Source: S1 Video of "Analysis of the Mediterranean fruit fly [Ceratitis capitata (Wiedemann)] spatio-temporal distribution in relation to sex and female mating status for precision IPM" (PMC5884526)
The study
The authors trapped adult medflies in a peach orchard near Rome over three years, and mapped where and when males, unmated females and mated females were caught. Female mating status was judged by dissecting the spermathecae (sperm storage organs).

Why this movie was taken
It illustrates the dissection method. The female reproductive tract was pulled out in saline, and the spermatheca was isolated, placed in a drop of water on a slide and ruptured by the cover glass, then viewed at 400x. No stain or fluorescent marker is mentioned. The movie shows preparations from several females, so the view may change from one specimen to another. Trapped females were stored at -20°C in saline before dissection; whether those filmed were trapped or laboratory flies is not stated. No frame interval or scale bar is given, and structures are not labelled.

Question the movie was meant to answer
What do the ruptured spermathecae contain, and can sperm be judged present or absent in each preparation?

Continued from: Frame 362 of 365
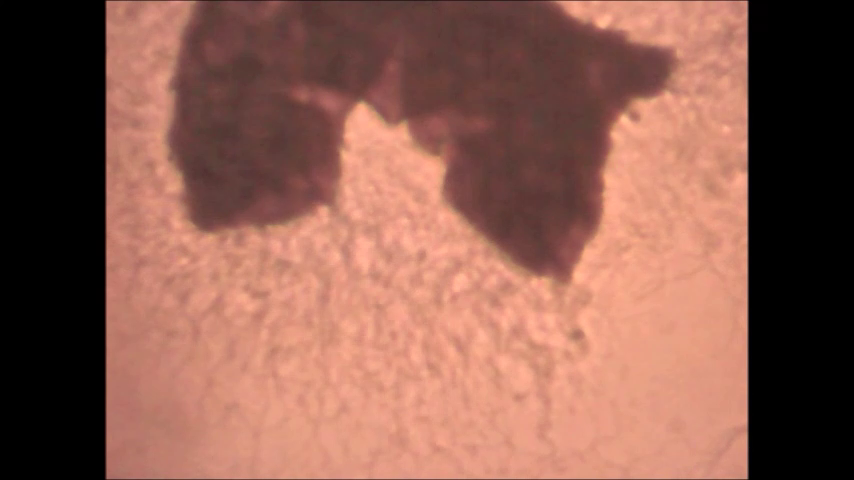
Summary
A mated female medfly keeps sperm long-term in paired, cuticle-lined spermathecae, which refill the fertilization chamber (PMC4255777). Breaking the capsule exposes this record of mating. Three preparations appear, probably from different females, all already ruptured.

In the first (frames 1–69), threadlike sperm run in sheaves through a gap between dark capsule pieces. They switch between aligned bundles and crossed mesh; after frame 18 the capsule edges and round bodies are nearly still, so slide movement cannot explain this. Threads packed in the gap change far less. Farther out, whorls turn from spirals to rings to separate arcs, as freer sperm coiling near the glass would. Dynein-driven flagellar beating is the probable cause.

In the second (frames 70–161), long single threads extend from a mesh into clear water. They shift along the margin, stall, then change shape abruptly near frames 143–146, out of step with a slowly creeping bubble edge. Coarse material in the capsule cleft barely rearranges.

In the third (frames 163–362), a fan of spilled contents keeps gaining and losing streaky order. Its pattern travels outward from the break throughout, while the fringe, capsule and granules in the notch stay put. This is probably bending waves in crowded tails, although focus and exposure account for some flicker.

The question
The movie answers it partly. The capsules release masses of long, flexible threads, best read as sperm tails, so I would score sperm present, and the female mated, in all three. The threads show best in frames 1–69 (sheaves and whorls) and 78–161 (single threads in water). The third preparation is softer, and its call rests on fringe threads and local, outward-running rearrangement (frames 163–362).

Three limits remain. No sperm heads or single beats are resolved, so identity rests on thread form and behaviour. The still granular material in the second cleft and third notch stays unidentified. No preparation looks empty, so the movie lacks the contrast case; in a related fruit fly, Bactrocera dorsalis, torn spermathecae of virgin females were empty, while motile sperm swam out of those of mated ones (PMC11508684).

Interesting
1. *Crowded sperm carry a pattern outward without moving outward themselves (frames 163–362).* Neighbouring tails anchored at the break may synchronise into shared waves, which could matter for packing or release. I am confident of the direction, moderately of the cause, since slow outward creep is not fully excluded. High-speed phase contrast, with and without a dynein inhibitor such as ciliobrevin D, would test it.

2. *Motility seems to differ between preparations and with crowding.* The first and third rearrange locally, and freer sperm in the first coil into whorls, while tails in its gap hardly move; the second shows only stalled and abrupt bending (frames 70–161). Freezing, time since dissection or sperm age could explain this, but so could focus and compression. Confidence is low. Comparing fresh and -20°C-stored females of known mating date, with live/dead staining, would separate these.

3. *Granular material stays inside two broken capsules (frames 70–161 and 163–362).* It may be tightly coiled sperm, secretion or gland debris. In B. dorsalis a gelatinous matrix often blocks ruptures and holds sperm back (PMC11508684), and something similar is possible here. I am confident that it stays, not of what it is. DAPI would reveal sperm nuclei and a tubulin antibody their tails; unmated females would provide the control.

